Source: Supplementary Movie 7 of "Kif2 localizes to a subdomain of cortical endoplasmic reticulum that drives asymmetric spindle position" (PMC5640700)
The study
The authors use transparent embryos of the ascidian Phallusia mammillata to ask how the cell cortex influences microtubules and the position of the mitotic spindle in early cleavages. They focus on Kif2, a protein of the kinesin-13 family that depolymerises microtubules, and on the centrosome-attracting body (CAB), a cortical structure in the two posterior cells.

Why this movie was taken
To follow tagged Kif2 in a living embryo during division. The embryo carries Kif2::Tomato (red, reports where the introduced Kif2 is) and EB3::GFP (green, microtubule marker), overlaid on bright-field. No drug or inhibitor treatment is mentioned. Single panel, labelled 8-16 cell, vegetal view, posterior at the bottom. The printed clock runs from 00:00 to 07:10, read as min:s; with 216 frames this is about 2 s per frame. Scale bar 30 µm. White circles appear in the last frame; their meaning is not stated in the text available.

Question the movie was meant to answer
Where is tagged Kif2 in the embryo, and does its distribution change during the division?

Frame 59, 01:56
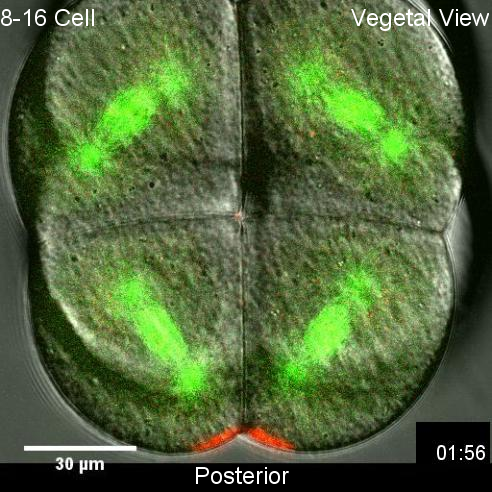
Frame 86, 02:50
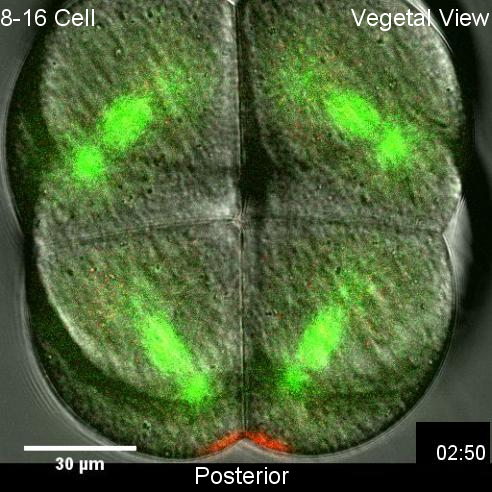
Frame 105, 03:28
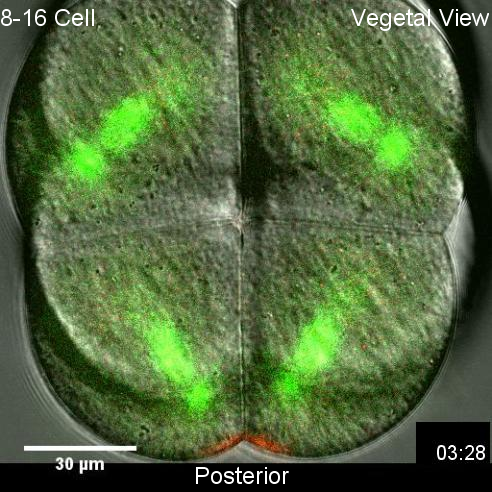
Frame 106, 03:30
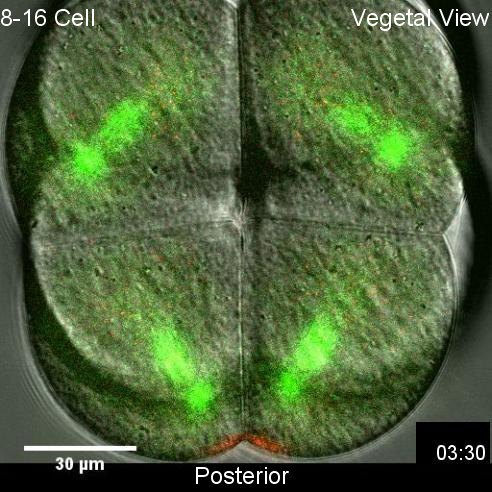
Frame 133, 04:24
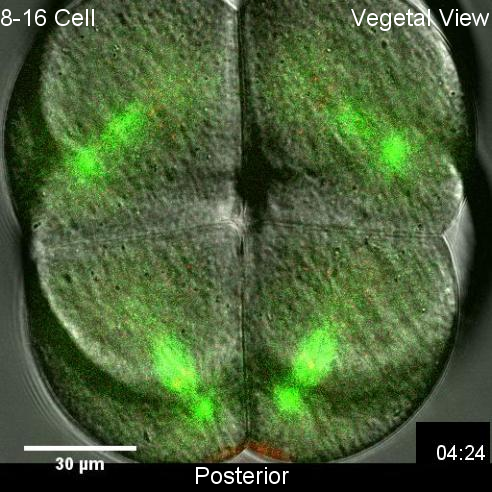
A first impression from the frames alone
The two CAB-facing poles converge on the midline while CAB Kif2 is falling; A4.1 lateral poles do not. The distance between the two CAB-facing poles is independent of embryo drift. By eye on the contact sheets it stays near 29-30 µm to about 01:50, then shrinks to roughly 24 µm by 03:28 and 21-22 µm by 05:12, and both spindles turn more toward the anterior-posterior axis. The lateral A4.1 poles keep nearly the same separation, so general narrowing or scaling is unlikely. Most of this convergence overlaps the Kif2 loss and precedes furrowing. The notes followed pole-to-CAB distance and missed this sideways movement and rotation. Release of a depolymeriser could let microtubules hold or pull at the CAB, but the coincidence does not prove cause (inference).

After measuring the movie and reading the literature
Spindle poles approach the midline before unequal cleavage
In all three sea-squirt embryos we could measure, the two rear spindle poles moved toward each other before the cells divided unequally, but the paper already describes this approach, and in both embryos where they could be followed the midline-side poles of the front cells moved together too.

The test that the causal reading needs, following poles in 3D with Kif2 held at or absent from the CAB, cannot be run on these movies. What can be tested is whether the poles converge, when, and whether A4.1 is a negative control.

In the 8-cell ascidian embryo each posterior vegetal cell (B4.1) divides unequally as one spindle pole nears the centrosome-attracting body (CAB) beside the midline. The two CAB-facing poles do converge: 30.7 to 21.9 µm between frames 1 and 170, with noise near 0.04 µm per pole. The same happens in 3 of 3 embryos measured: Movie 2, without introduced Kif2, 32.9 to 14.7 µm, and Movie 13, where one cell was exposed to nocodazole, about 40 to 23 µm. It therefore does not require tagged Kif2; endogenous Kif2 is not visible in those movies.

The time course is not as first described. About 2 µm is lost in the first 30 s, alongside a brightness jump that may be a focus change. Separation then changes slowly, 28.5 to 27.1 µm to frame 86, while red signal falls from 0.95 to 0.42 of its early level; the faster approach follows. That order does not favour Kif2 release as an immediate trigger, but one embryo cannot exclude a delayed or permissive role. The apparent 8-14 degree turn is a projection, and the far poles fade meanwhile.

A4.1 does not work as the control. Its lateral poles hold their separation, but they are the poles away from the midline. Its midline-side poles converge in 2 of 2 embryos: 43.2 to 33.9 µm here, with weak signal, and 37.1 to 21.7 µm in Movie 2. I first put this down to spindle elongation. Movie 2 goes against that as a full answer: spindles lengthen, but their midpoints also move inward, 43.7 to 36.1 µm in B4.1 and 60.5 to 52.3 µm in A4.1, with embryo width steady. The A4.1 shift is unexplained, and it conflicts with a purely CAB-specific reading of inward movement; published work finds CAB-dependent off-centring in B4.1 but not A4.1.

The source paper already reports pole approach from prometaphase through anaphase and proposes that Kif2 release facilitates it. It tracks poles around combretastatin uncaging and shows dominant-negative Kif2 keeps the pole away (Fig 6). A referee raised the timing problem. Seen: convergence in three embryos. Untested: its cause. What remains is one unplotted trace, of low interest.

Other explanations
1) Kif2 release triggers the sideways convergence. Tests needed and not possible here: Kif2 retained or removed with poles tracked over time, in several embryos. For: overlap in time; DN-Kif2 raises pole-CAB distance to 21.6 from 13.6 µm (Fig 6a). Against: much Kif2 is lost during the slow stretch; smoothed-rate correlation peaks at only 0.48 with a 40 s lag, n=1; A4.1 medial poles converge in 2 of 2 embryos. A delayed or permissive effect is not excluded. Specific trigger about 0.1.
2) Tilt in projection. Needs 3D tracking, not available. For: anterior poles fade; inward midpoint shift in both pairs. Against: CAB poles stay bright, all poles visible in Movie 2 while distances change. Sole cause about 0.1; contributor to the angle change about 0.6.
3) Embryo narrowing, drift or zoom: A4.1 lateral separation steady, Movie 2 width steady. Below 0.05.
4) Early focus change: may explain the first 2 µm, not the later 6 µm.
5) Furrow pushing: by eye, indentation is clear only from about frame 148. Below 0.05 for most of the movement.

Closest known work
PMC5640700 (source, opened by passages and offsets): same pole approach, stage and proposed Kif2 link; it reports pole-CAB or pole-cortex distance, not pole-pole separation.
PMC5319837 (opened by passages): B4.1 spindles off-centre over 10%, reduced after removing the CAB precursor; A4.1 under 10% and unaffected. No Kif2 timing. This CAB-dependence for B4.1 but not A4.1 sits against reading my A4.1 result as the same process.
PMC8691831 (opened by passages): one division earlier, vegetal pole moves rapidly to the CAB at anaphase onset; tilt 9.6 to 21.3 deg.
Prodon et al. 2010 (cited by all three, not found, not opened): a lead only.
Left as new: only the pole-pole trace against Kif2 in one embryo.

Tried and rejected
Elongation as a sufficient cause: rejected, midpoints of B4.1 and A4.1 spindles both shift inward in Movie 2. A two-phase time course: weakened, the first drop coincides with a brightness jump and Movie 2 lacks a slow stretch. Bright-field midline: jumped between x about 243 and 260, single-pole midline distances dropped. Red centroid as CAB position late: too little red after about frame 126. A4.1 medial track after frame 105, B4.1 outer tracks after about frame 91, body-centroid separations: lost poles or biased by fading. Rate correlation: weak, n=1.

